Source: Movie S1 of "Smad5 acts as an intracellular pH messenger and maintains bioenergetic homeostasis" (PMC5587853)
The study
The authors work on Smad5, a protein known as a downstream component of BMP signalling. They change the surroundings of cultured human cells (temperature, external pH, osmolarity) and examine Smad5 in them, using GFP-tagged protein, mutants and knockout lines.

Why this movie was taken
It is the temperature experiment in live cells. HEK293 cells expressing GFP-Smad5 were cultured at 37°C and then placed at 25°C for recording. Green is GFP-Smad5, so brightness reports where the tagged protein is and how much is present. Single panel, one green channel; no separate nuclear or membrane marker is described. No drug treatment is mentioned for this movie. The clock printed at lower right runs from 00:00 to 06:06; its units are not labelled but are most likely minutes:seconds. The file has 51 frames, about 32 of them distinct. No scale bar is visible, and the microscope and frame interval are not stated.

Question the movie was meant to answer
Does the distribution of GFP-Smad5 within the cells change after the move from 37°C to 25°C, and if so, how and how quickly?

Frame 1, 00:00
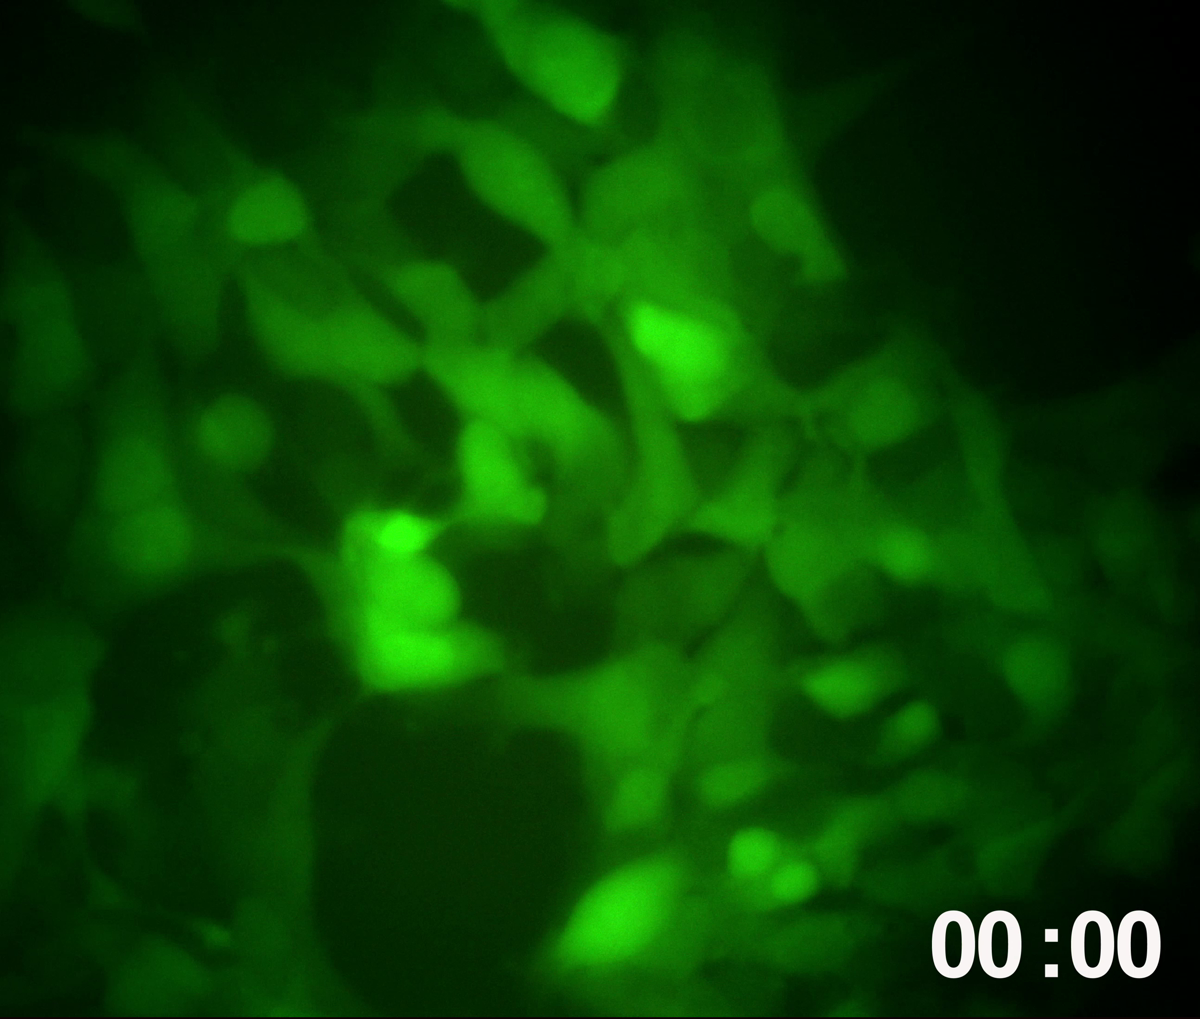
These HEK293 cells, human embryonic kidney-derived epithelial-like cells, start with GFP-Smad5 in both nucleus and cytoplasm, but the balance differs between cells. Most elongated and polygonal cells are filled to their tapering ends with no clear boundary, which suggests similar concentrations in both compartments. Others are nuclear-rich: a tapering cell, or overlapping pair, at the outer edge opposite the broad upper cell holds two round, nucleus-sized bodies clearly brighter than its cytoplasm, and the small bright pair near the lower margin looks like two bright nuclei within dimmer cytoplasm. The broad upper cell has only a very faint nuclear outline. Without a nuclear marker these identities are probable, and thick or overlapping cells could hide other differences.

From other work, receptor-regulated Smads shuttle continually through nuclear pores. BMP receptors phosphorylate Smad5 at its C-terminus, it joins Smad4, and the complex accumulates in the nucleus to regulate genes. Distribution at any moment therefore reflects import, export and retention by binding partners.

The experiment asks whether cooling, with no BMP mentioned, shifts that balance. A drop of 12°C slows enzymes and transport, and can alter cytosolic pH and protein charge; in HEK293FT cells the nuclear share of GFP-Smad5 falls as pH rises (PMC12494554). The useful readout is nuclear-to-cytoplasmic contrast within each cell. How long the cells had already been cooling is not stated.

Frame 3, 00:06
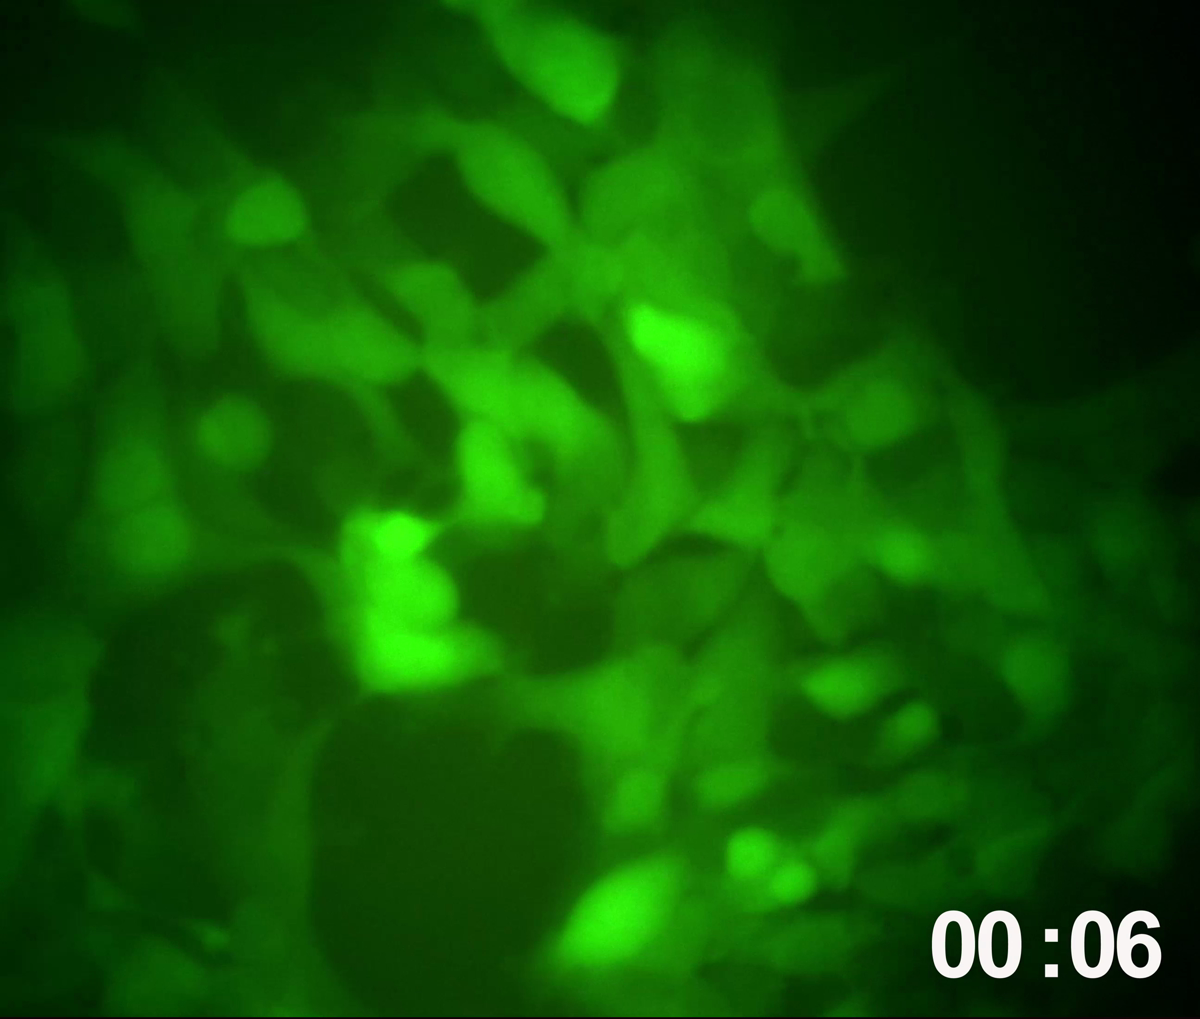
GFP-Smad5 has not visibly moved between compartments in these first six clock units. The same cells keep their outlines, most interiors stay evenly filled, and the bright nuclei of the tapering outer cell and the small pair remain as distinct as before once the extra haze is allowed for. The higher signal is not new protein: the cell-free gaps brighten along with the cells, which points to a change in illumination, exposure or focus. Making GFP and maturing its chromophore would take many minutes, longer still in the cold.

A lack of response this early need not mean that Smad5 ignores cooling. GFP-Smad5 is roughly 80 kDa, too large to diffuse quickly through nuclear pores, so a new balance must build up through carrier-assisted import, export or altered retention. Cooling may already be changing cytosolic pH or binding, but this frame cannot show that. Cell shape is also steady, so there is no sign of gross swelling or shrinkage.

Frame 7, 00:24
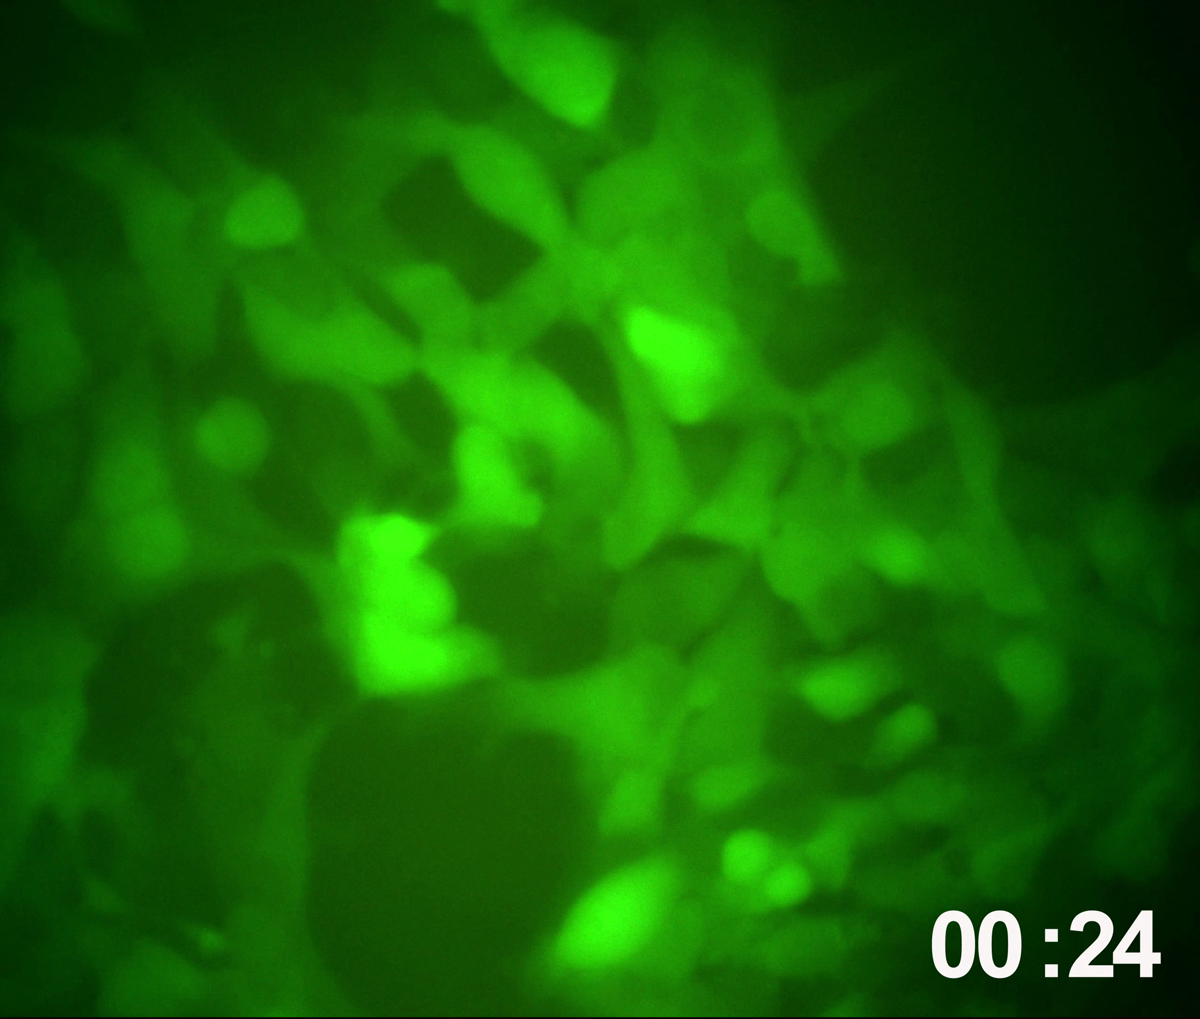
GFP-Smad5 still shows no clear net movement between nucleus and cytoplasm after 24 clock units. Spindle-shaped and polygonal HEK293 cells remain evenly filled, while the small bright pair and the tapering outer cell still hold round, probably nuclear bodies brighter than their cytoplasm. The broad, flat cell at the upper margin keeps the faint, nucleus-sized outline it had at the start, too weak and isolated to count as import or export. The cell-free gaps continue to brighten with the cells, so the rising signal does not report more Smad5, and the added haze flattens apparent nuclear contrast.

This steadiness argues against an abrupt relocation in the recorded period. It does not mean the protein is immobile: molecules may be exchanging through nuclear pores with import and export balanced, which average brightness cannot reveal. Cells also keep their shapes and contacts, so gross rounding or detachment is not complicating the readout.

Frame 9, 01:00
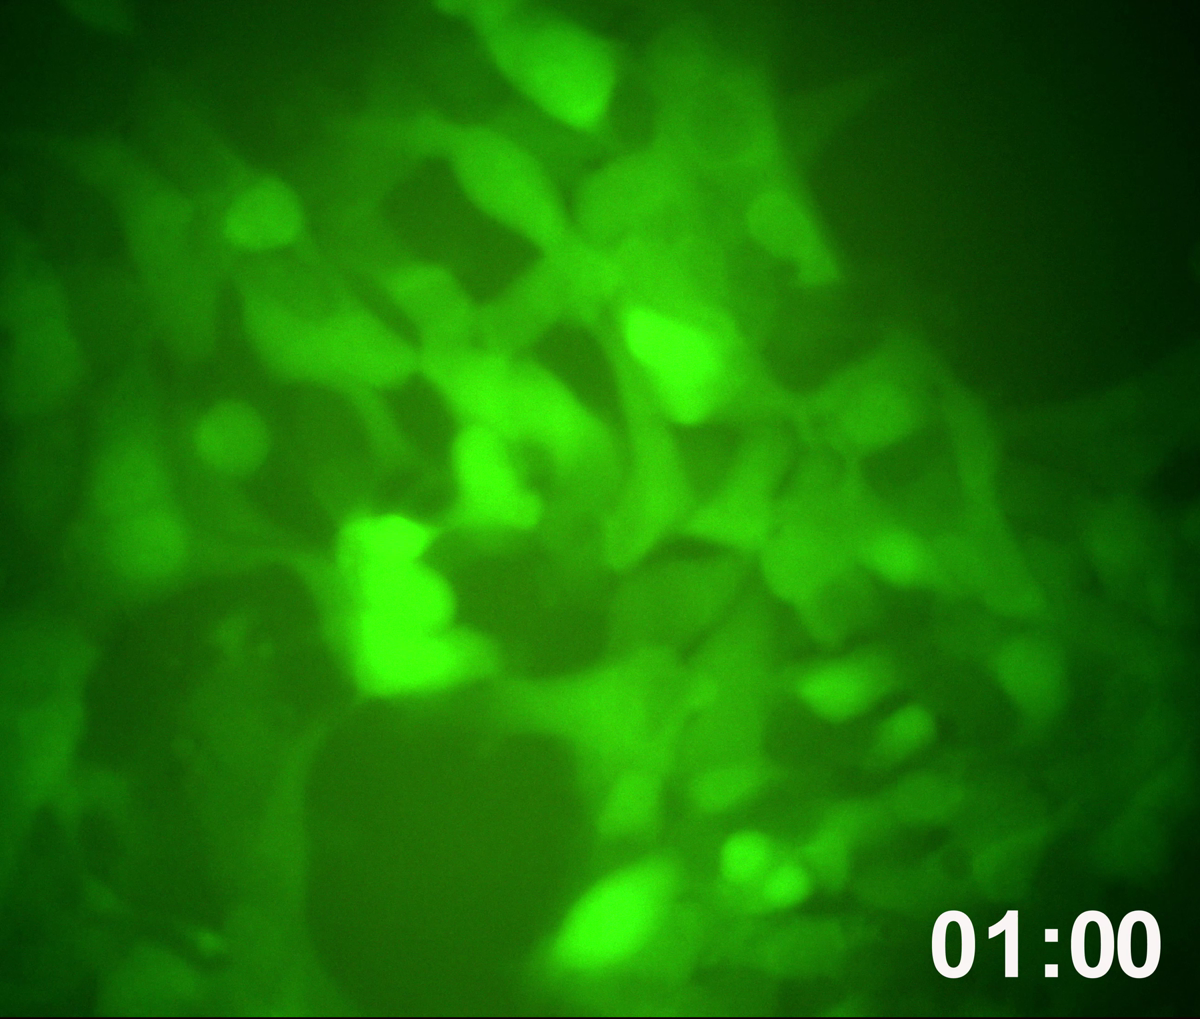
GFP-Smad5 still shows no field-wide shift between nucleus and cytoplasm. The moderately bright spindle-shaped and polygonal HEK293 cells stay filled from body to tapering ends, and the nuclear-rich cells keep their bright nuclei: the small pair's remain about 1.8 times their cytoplasm after the glow of a cell-free gap is subtracted, as at the start. The faint outline in the broad upper cell may have deepened marginally, but by too little to rely on. Cell-free gaps have brightened along with the cells, so the added signal again does not indicate more Smad5. The brightest cluster looks nearly uniform because its signal is close to saturation, which could hide a nuclear difference there.

Any change in Smad5's charge, binding or transport is therefore still too small to alter the average distribution in most cells. The clock jumps from 00:24 to 01:00 in a single image, so it probably counts playback time and gives order, not the real speed of the response. Cell outlines and contacts remain steady, giving no sign of gross shrinkage or detachment.

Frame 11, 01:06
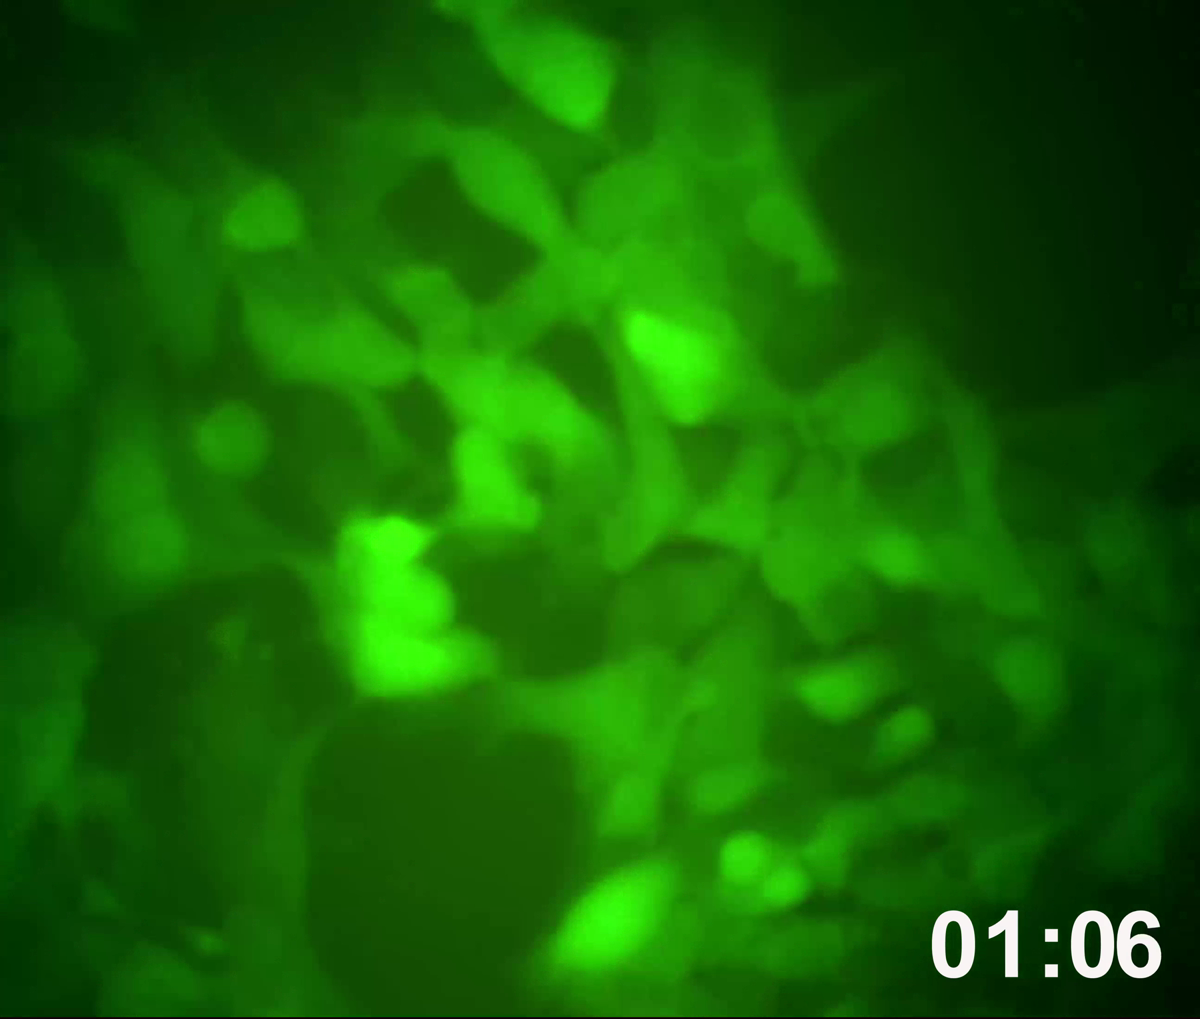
GFP-Smad5 has not visibly changed compartments in these six clock units. The whole field dims, but the cell-free gaps darken together with the cells, and the drop abruptly reverses the earlier rise. That fits a change in illumination or exposure better than loss of the protein. Degradation through the proteasome would normally take far longer, would be slowed by cooling, and would not darken every cell and gap in step.

The dimming does offer a useful check. The brightest cluster is less saturated, so its lobes, probably separate rounded or overlapping cells, can be told apart, yet none shows a clear nucleus brighter or darker than its cytoplasm. The spindle-shaped neighbours also stay evenly filled, and the broad upper cell's faint nucleus-sized outline is no stronger. Saturation alone therefore was probably not hiding a large shift, although haze and the smoother image could still conceal a small one. Cell shapes and contacts are unchanged.

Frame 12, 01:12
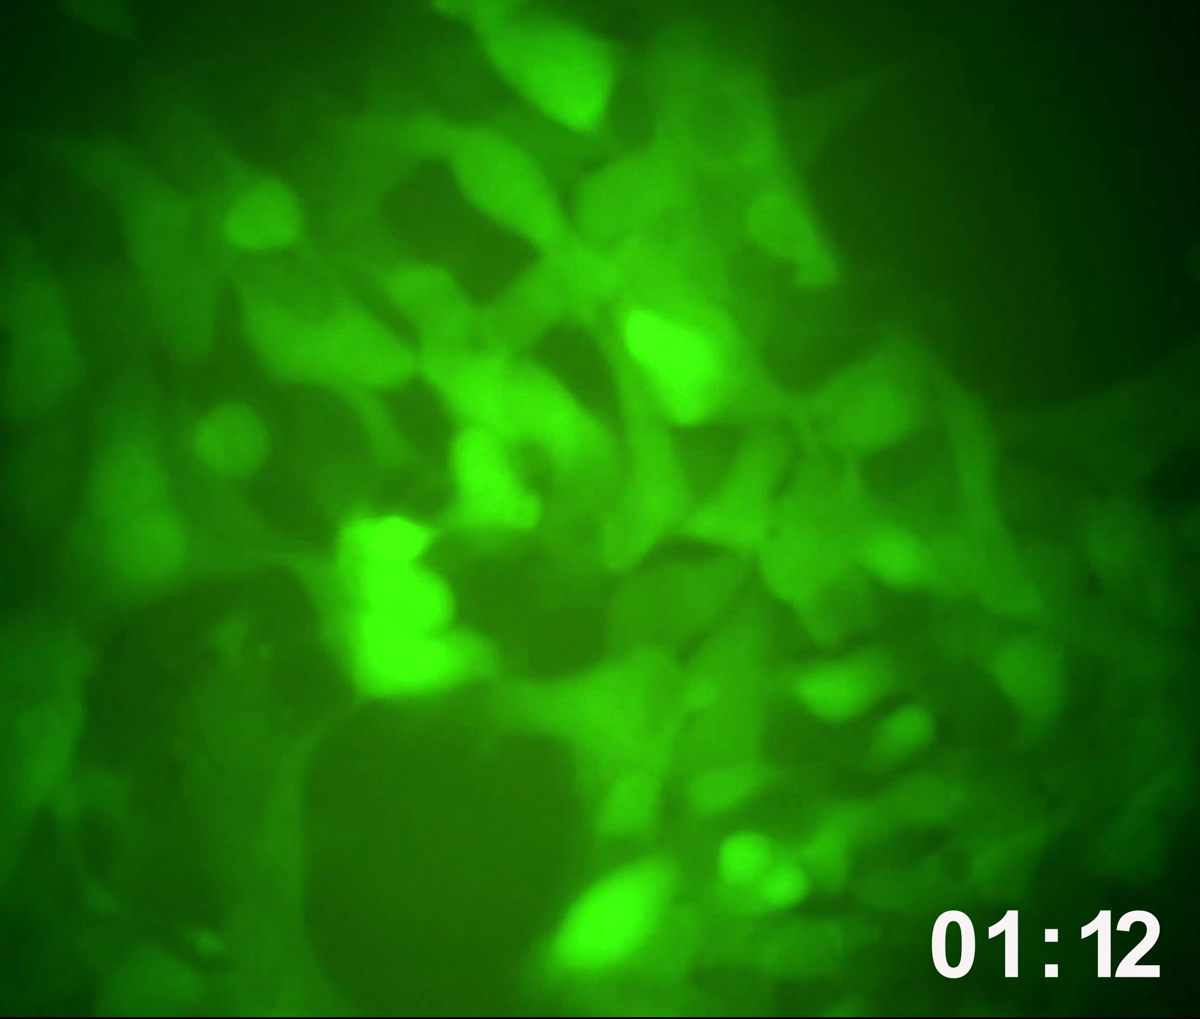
GFP-Smad5 again shows no visible net movement between nucleus and cytoplasm. The signal lost at 01:06 has returned in cells and cell-free gaps together, which supports the earlier reading that the dip came from illumination or exposure. Degradation and resynthesis of this much fluorescent protein would not rise and fall in step with empty gaps.

The finer detail now visible adds a check away from the saturated cluster. The tapering outer cell still holds two round, probably nuclear bodies brighter than its cytoplasm, and the small pair keeps its bright nuclei with contrast unchanged from 01:06, while most dimmer polygonal cells remain evenly filled. A nuclear-rich pool has therefore not yet drained visibly in the cells best placed to show it. The small, round dark spot in one polygonal cell has been there since the start and is too small for a nucleus; it is possibly a vacuole or a gap between cells, not evidence of export. Cell shapes and contacts also hold.

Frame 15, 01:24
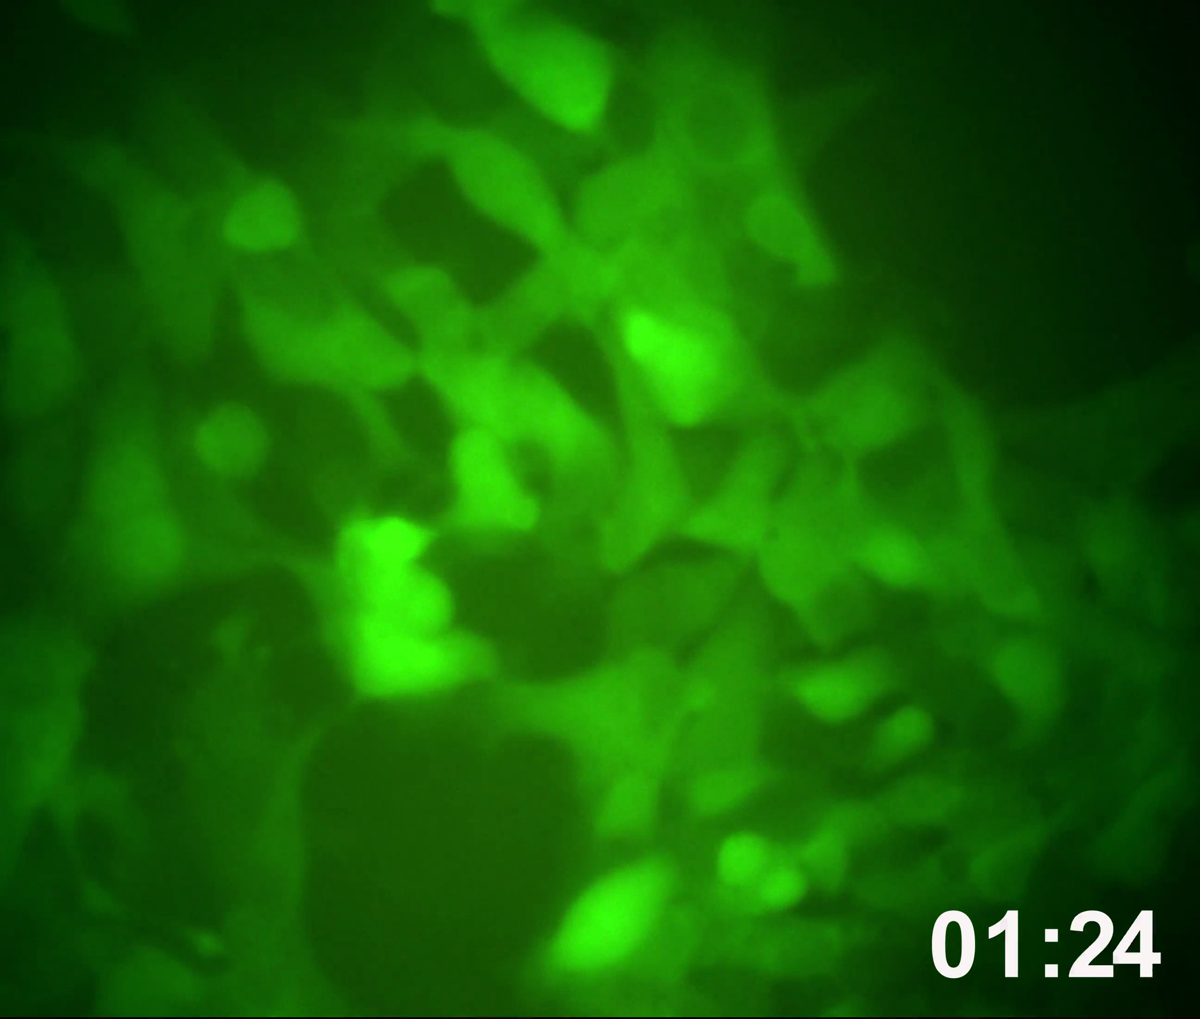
GFP-Smad5 is probably beginning a small net shift out of nuclei in several cells. The broad upper cell's nucleus is slightly dimmer than its surround, faint round outlines are appearing in the crowded cells below it, and the bright nuclei of the tapering outer cell and the small pair stand out slightly less than at 01:12. Cells that began nuclear-rich and cells that began even are thus moving the same way, as expected if export begins to exceed import or nuclear retention weakens. Each change is only about five percent, so this frame alone would not establish it.

The overall signal falls over these twelve clock units, but cell-free gaps darken along with the HEK293 cells, so the fall does not show Smad5 being degraded. Reduced illumination or exposure explains it best; some photobleaching of GFP is possible. Less haze could sharpen an existing dark outline, but it should make bright nuclei stand out more, not less. Most spindle-shaped cells remain filled, and shapes and contacts hold steady.

